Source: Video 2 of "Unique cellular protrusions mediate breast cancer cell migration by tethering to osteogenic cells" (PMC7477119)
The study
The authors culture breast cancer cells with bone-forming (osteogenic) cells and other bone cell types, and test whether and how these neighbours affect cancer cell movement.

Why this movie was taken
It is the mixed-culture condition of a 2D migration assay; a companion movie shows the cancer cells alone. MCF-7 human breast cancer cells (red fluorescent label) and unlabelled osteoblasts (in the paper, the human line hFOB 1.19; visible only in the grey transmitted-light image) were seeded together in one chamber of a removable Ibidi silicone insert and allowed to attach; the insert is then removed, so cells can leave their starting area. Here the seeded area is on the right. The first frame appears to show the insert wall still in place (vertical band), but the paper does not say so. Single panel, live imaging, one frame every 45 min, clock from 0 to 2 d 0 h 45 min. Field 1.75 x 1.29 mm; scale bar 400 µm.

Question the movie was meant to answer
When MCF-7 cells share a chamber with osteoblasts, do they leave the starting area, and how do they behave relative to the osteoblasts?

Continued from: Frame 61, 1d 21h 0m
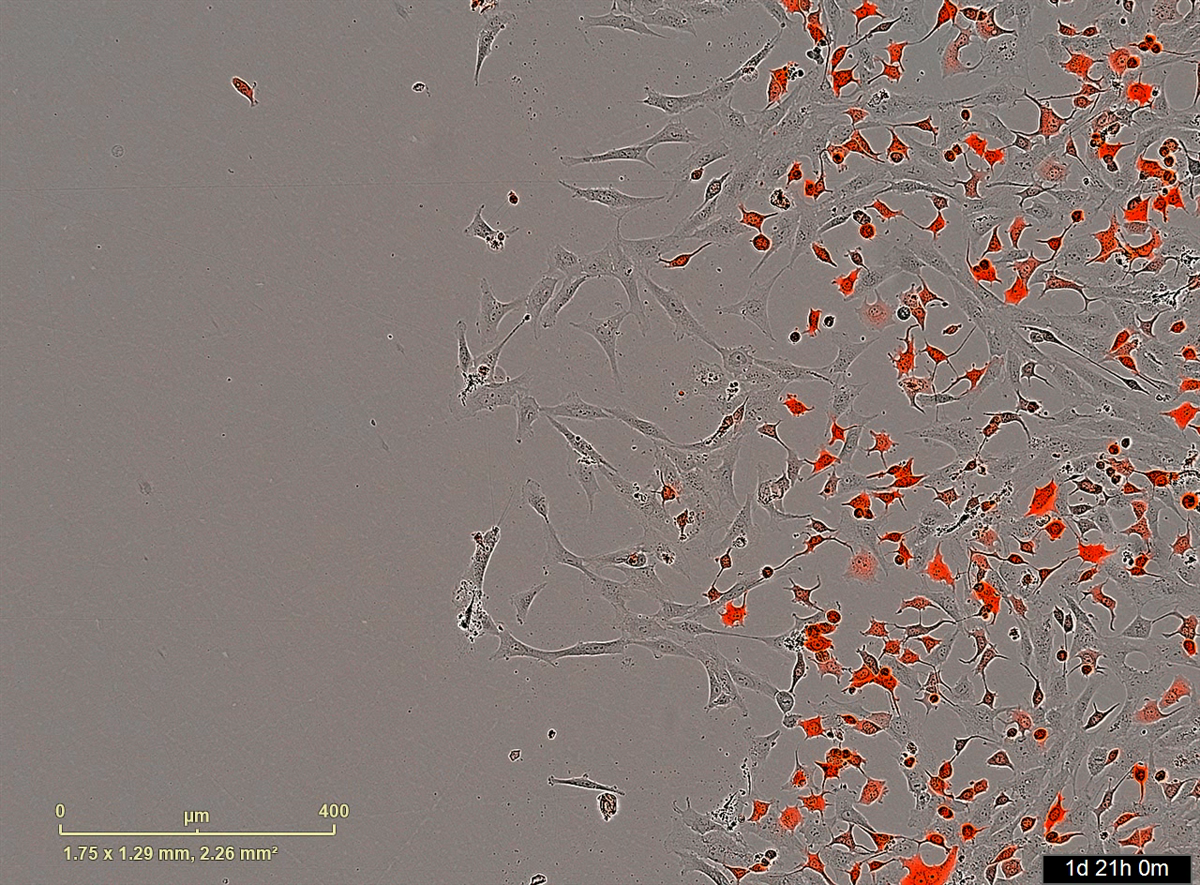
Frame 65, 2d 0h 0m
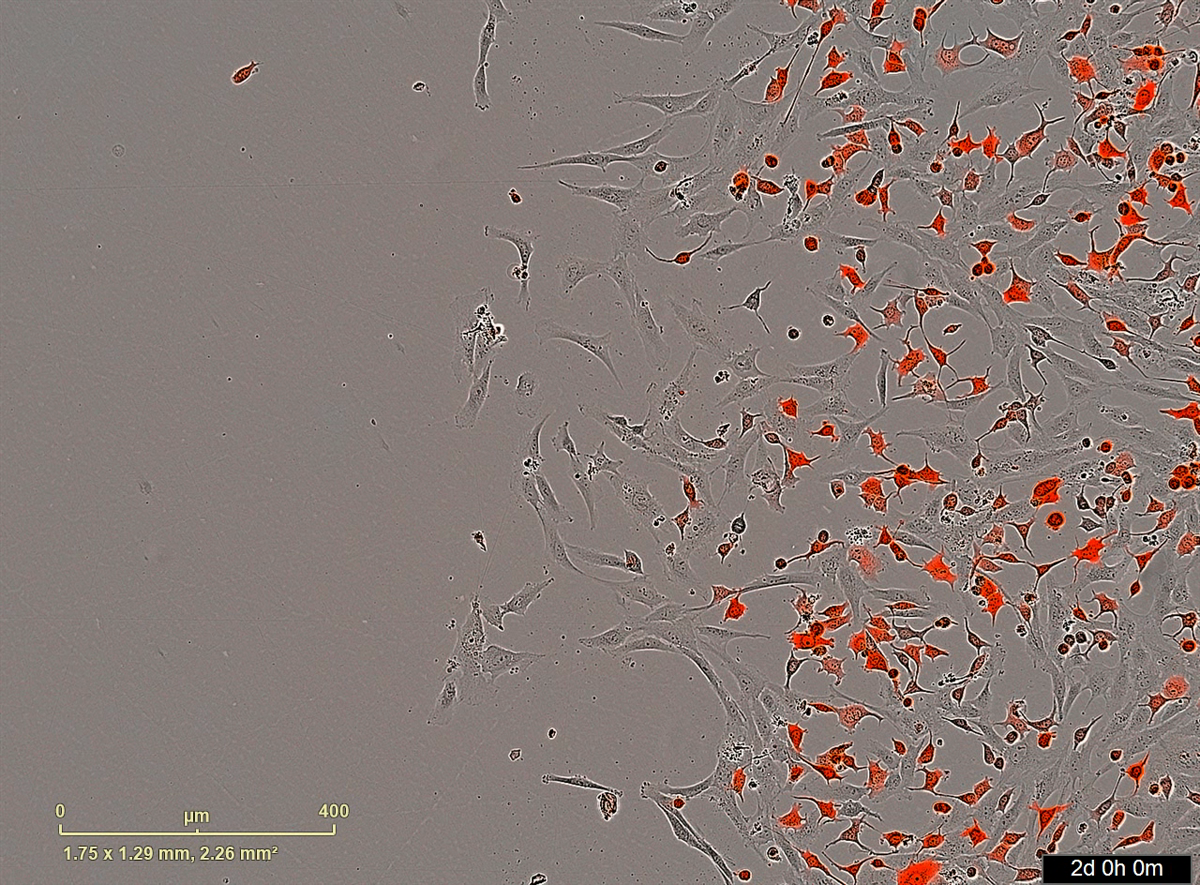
Osteoblasts now split their front into small outposts, continuing to scatter without advancing as a sheet. The lower outpost opens into three or four flat, spread cells after 22 h 30 min and parts from the main network, gaining about 40 µm; the granular clump there breaks up, so living cells had lain among or under it. Another outpost carries granular material about 85 µm along the edge, again showing that debris can ride on living cells. One upper spindle gains roughly 60 µm while its neighbour holds still. Between the outposts, an unlabelled cell forms a round pair by 23 h 15 min, with spread cells there 45 min later: probably an osteoblast dividing at the front.

Most MCF-7 cells along the margin hold position, but two compact ones travel on osteoblasts. One near the lower edge sits on a long spindle and moves about 55 µm outward between 22 h 30 min and 24 h. A weakly labelled one on the upper spindle group shifts by a similar distance, matching the gain of its neighbours. A third, near the upper margin, stretches two opposed thin processes between osteoblasts without moving, so attachment does not always give net transport.

The solitary cell rounds, then re-elongates without travelling far, and the labelled body left behind farther out stays where it was dropped. Deeper in, one bright cell stays round throughout, its fate unclear.

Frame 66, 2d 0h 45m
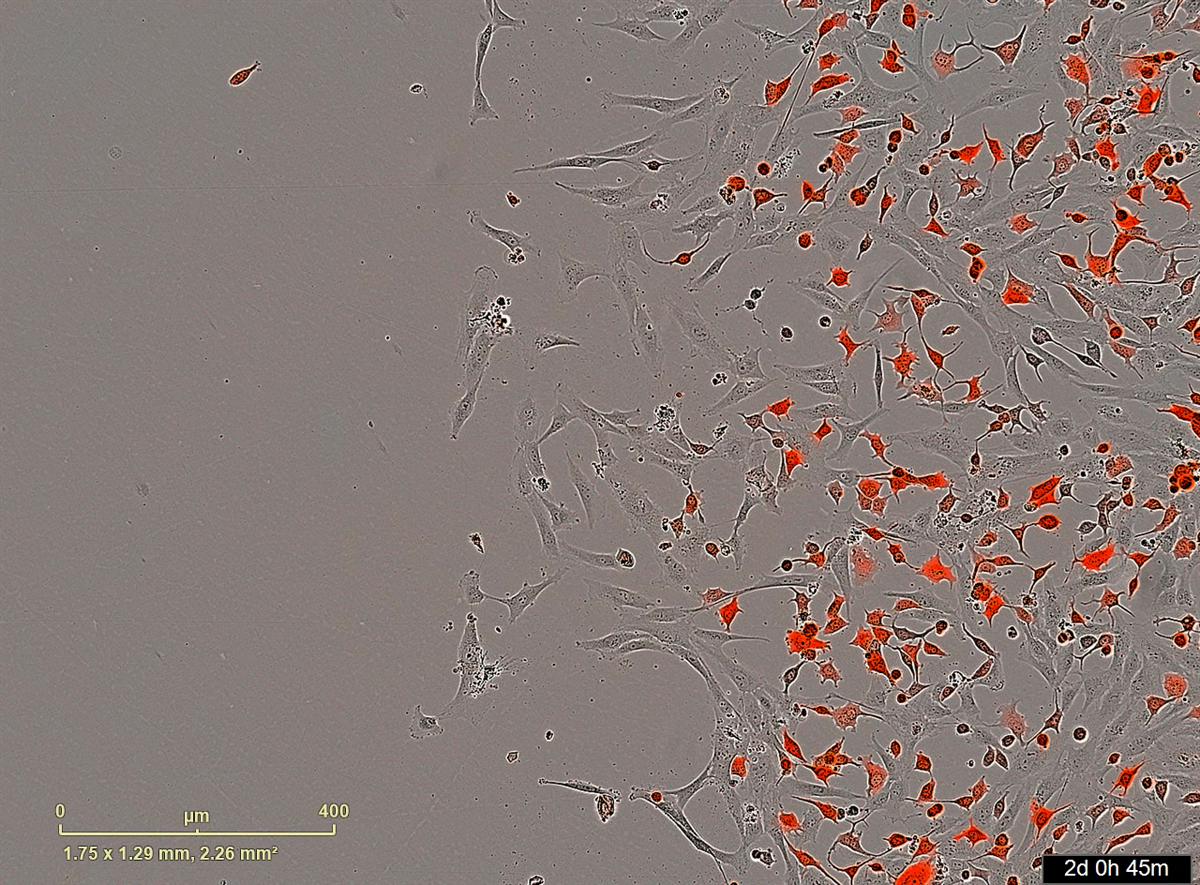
Osteoblasts keep scattering and turning over, while the MCF-7 cells remodel in place. In the lower outpost, one of the flat osteoblasts appears to collapse into a granular clump trailing fine spikes, probably retraction fibres still anchored to the plastic. This could be death or fast retraction around carried debris. A neighbour gains roughly 35-40 µm outward. Closer to the main front, another spindle pulls in about 50 µm of tail, the rear retraction expected of a crawling cell.

Just inside the margin, a star-shaped, apparently unlabelled cell breaks into two dark round bodies and a beaded thread within 45 min, which suggests apoptosis.

The bright MCF-7 cell that had stayed round deeper in now elongates with pointed ends. It is alive and probably respreading, with no daughters visible. The compact labelled cell on a lower osteoblast shifts another 30 µm outward with its carrier; the solitary cell and most marginal MCF-7 cells stay put. Osteoblast exit does not draw most cancer cells out: only those that stay physically attached to a moving osteoblast travel, and only while the attachment lasts.

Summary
Osteoblasts and MCF-7 cells shared one starting area but used the free edge differently. By 1 h 30 min the insert was off and both types were gripping and spreading; one defocused frame hides its removal. From about 5 h, unlabelled cells, probably osteoblasts, lengthened into spindles and crawled out singly or in loose chains. They did not form a sheet: chains formed, broke and regrouped, cells divided or fragmented at the front, and advance stalled near 1 d 6 h before resuming. By 2 d 0 h 45 min the farthest lay roughly 450-500 µm beyond the original edge. Most MCF-7 cells spread, divided and changed shape within the seeded area. A minority moved outward in short episodes, several while attached to osteoblasts by thin processes or sitting directly on them.

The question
Yes, but only a few MCF-7 cells leave, and several of those that can be followed travel in contact with osteoblasts. At the end about 6 of some 140 labelled cells lie more than 100 µm beyond the wall's edge, the farthest near 190-200 µm. In the companion movie of MCF-7 cells alone, none of about 85 lies that far out at a similar time. Measured from each movie's own starting front, the difference is smaller (about 8 against 5 beyond 100 µm; 4 against 1 beyond 150 µm), and these are single movies. The manner is clearer. Near 1 d 9 h to 1 d 12 h, one MCF-7 cell lying on an osteoblast is drawn into a process of about 110 µm and its body follows by about 100 µm in all, rounding once the process is gone. Others move 50-65 µm along osteoblasts around 1 d 12 h to 1 d 14 h and near 2 d. A weakly labelled round body, a rounded cell or remnant, rides an osteoblast for about 0.5 mm. Neighbours that merely lie close, such as the spiky cell at 18 h, are left behind. The movie therefore supports passive transport by attachment more than a general gain of motility.

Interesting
First, the tethers. Thin processes between MCF-7 cells and departing osteoblasts lengthen to about 65-110 µm, then shorten, break or pull the body along. A closer companion movie shows a labelled process lengthening as an osteoblast walks away and recoiling after release. Force from the osteoblast is the likely driver, but nothing here reports force or the adhesion molecules. MCF-7 cells use E-cadherin as their main cell-cell adhesion molecule (PMC2775934), and cadherins of different types can bind between different cells (PMC8190030), so a mixed junction is a plausible guess. Blocking cadherins, or osteoblast contractility, would test it. MCF-7 cells alone also make thin tails, so it is the attachment to a moving partner that stands out.

Second, MCF-7 cells remain mostly separate, compact and spiky among osteoblasts, whereas alone they pack into patches by two days. Osteoblasts lying between them, altered junctions, or different density could explain this. E-cadherin staining and osteoblast-conditioned medium would help.

Third, granular bodies accumulate, some on moving osteoblasts. One shrunken cell respread before collapsing for good, so rounding and granules alone do not show death. A caspase reporter and labelled osteoblasts would separate death from carried debris.

